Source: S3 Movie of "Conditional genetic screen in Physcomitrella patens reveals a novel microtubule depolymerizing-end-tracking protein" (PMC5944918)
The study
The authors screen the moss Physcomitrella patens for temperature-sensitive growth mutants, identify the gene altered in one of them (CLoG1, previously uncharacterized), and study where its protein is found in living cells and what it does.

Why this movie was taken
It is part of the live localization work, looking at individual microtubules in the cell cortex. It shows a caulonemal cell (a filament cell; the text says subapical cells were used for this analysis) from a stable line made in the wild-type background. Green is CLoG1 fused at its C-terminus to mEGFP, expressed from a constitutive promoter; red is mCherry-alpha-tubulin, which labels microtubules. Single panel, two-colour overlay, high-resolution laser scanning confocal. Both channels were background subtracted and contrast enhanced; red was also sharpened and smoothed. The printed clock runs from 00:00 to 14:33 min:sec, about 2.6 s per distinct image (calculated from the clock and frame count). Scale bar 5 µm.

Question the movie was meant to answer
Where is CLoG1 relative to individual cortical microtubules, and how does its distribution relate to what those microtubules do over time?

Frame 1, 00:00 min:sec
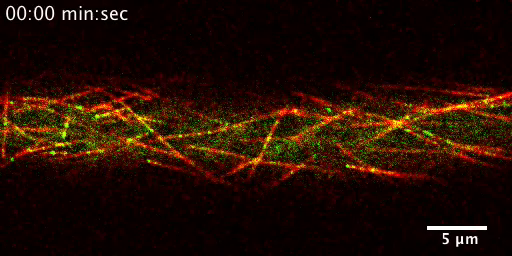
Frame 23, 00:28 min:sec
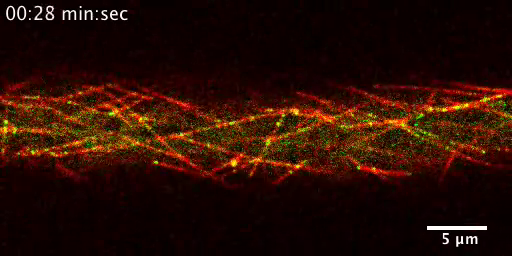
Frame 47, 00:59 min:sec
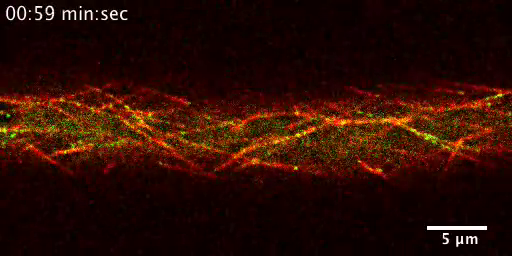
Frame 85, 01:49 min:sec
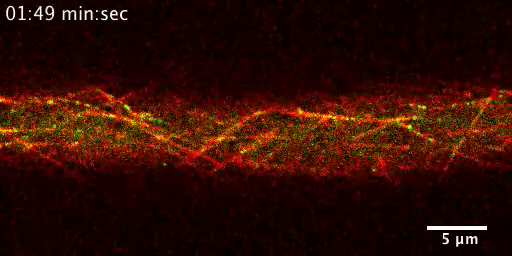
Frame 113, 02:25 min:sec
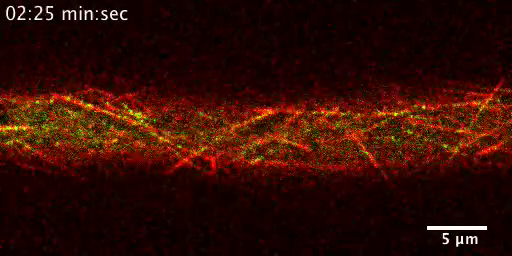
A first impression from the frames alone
Both ends of one shrinking microtubule carry CLoG1, so the mark may follow shrinkage rather than polarity. Seen: one end retreats slowly under a strong spot, then the opposite end retreats faster with a fainter spot, until only a short piece remains. Elsewhere, spots ride both slow (about 1-2 µm/min) and fast (about 5-10 µm/min) ends. Known: cortical minus ends usually pause or shorten slowly, while plus ends shrink fast after catastrophe. Inference: CLoG1 may recognize a structure common to disassembling plus and minus ends, which would be unusual for an end-tracking protein. Spot brightness may also vary with shrinkage speed. Polarity is not marked here.

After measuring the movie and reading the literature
Moss protein marks both shrinking microtubule ends
On one moss microtubule that shortens from both ends at different speeds, the protein CLoG1 sits on both retreating tips, which is the very example the authors published to show this.

What cannot be tested comes first: nothing here marks polarity, and no movie tests what CLoG1 recognises. So 'both ends' can be seen, but 'plus and minus' and a shared end structure are inferences.

The reader's microtubule is real. At the lower edge of the cell, its left end retreats at 1.87 µm/min under a strong spot from frame 1. Its right end carries a faint, stationary spot until about frame 23, then retreats at 5.4 µm/min with the spot while the left end continues. The tubulin line between them has no gap in 14 of 14 images, which favours one polymer though overlap cannot be excluded. Two neighbours in the same cell do the same, so the count is three of three two-ended microtubules, one cell.

Several measurements go against a simple reading. The slow tip is brighter than nearly all of the lattice in every image, but the fast tip is only brighter than its immediate neighbourhood; patches elsewhere on the lattice often exceed it. The right-hand spot was already present before that end moved, so shrinkage is not shown to be required. A second polymer joins the slow end and makes the last short piece a composite.

The fast end is dimmer in all three microtubules: 64 against 158, 88 against 188, 115 against 176. My first track of one neighbour suggested equal brightness, but it had jumped to the other end's spot, and I withdraw it. The difference remains unresolved, because all three fast ends begin at the same dim cell edge, spots and tubulin brighten together as they move inward, and a fast end in S5 looks bright.

The finding itself belongs to the authors. S6 is this same microtubule (image match up to 0.93), and Fig 8A shows it with slow and fast ends marked. S7 is a neighbour in the same cell, so the two published two-ended examples are not independent. The text states tracking of plus and minus ends, reports 46 ends from three cells in two speed classes, and notes no accumulation on growing microtubules. It also discusses how unusual two-ended tracking is and its likeness to kinesin-13; MCAK, a kinesin-13, accumulates at both ends in vitro.

Verdict: seen and correctly read in the main, mechanism untested, already fully reported. Only brightness against speed is unprinted, and it is confounded.

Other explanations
(1) CLoG1 rides on or acts with a two-ended depolymerase such as a kinesin-13: for, MCAK accumulates at both ends in vitro and the authors propose it; against, no test here. 0.35, can coexist with the best explanation.
(2) Lattice patches swept up or exposed by retreating ends: for, static patches are often brighter than the fast tip, fast-end spots brighten on the way in (30 to 177 and 41 to 140), and the main fast spot brightens and slows to 0.8 µm/min after meeting a patch; against, red rises too (edge to focus) and the slow-end spot does not grow. 0.3 for the fast ends, 0.1 for the slow.
(3) The line is two overlapping polymers: for, brighter red middle and an intruder; against, no gap in 14/14 and it recurs on two neighbours. 0.15.
(4) Faster ends carry dimmer spots: for, 3 of 3 two-ended microtubules: 64 v 158, 88 v 188, 115 v 176; green over nearby lattice red 0.50 v 1.00 and 0.70 v 1.52 in the two neighbours; against, all three fast ends start at the same dim lower cell edge, and the fast end in S5 is bright by eye. Unresolved.
(5) Bleed-through or noise: unlikely, green peaks do not follow red and tracks are smooth.

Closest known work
Nearest: PMC5944918 (source), opened: same event, same inference. What is left as new: only the unplotted relation of brightness to speed, which is confounded here.
PMC10450741, opened passages: MCAK accumulates at both ends and depolymerizes both in vitro, KIF2A prefers minus; different proteins, polarity marked.
PMC5090061, opened passages: MCAK recognizes ends over lattice; different protein.
PMC10756542, opened passages: SPIRAL2 binds and stabilizes plant minus ends; one-ended and stabilizing.
PMC5288973, opening only, not opened: Arabidopsis proteins on growing plus ends; opposite preference.
No CLoG1 follow-up found.

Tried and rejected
My first automatic track of a neighbour's lower end (peak 141, 3.1 µm/min) jumped onto the upper spot; profiles in a check showed this, and a check replaced it (88±37). An earlier statement that its two ends are equally bright is withdrawn. A sweep-up reading of the slow end: its spot does not brighten. Slowing of the fast end at a patch (5.4 to 0.8 µm/min): polymers overlap there, not used. Registration first gave no output or failed, then worked. The S7 kymograph was crowded; its ends were followed from seeded positions.

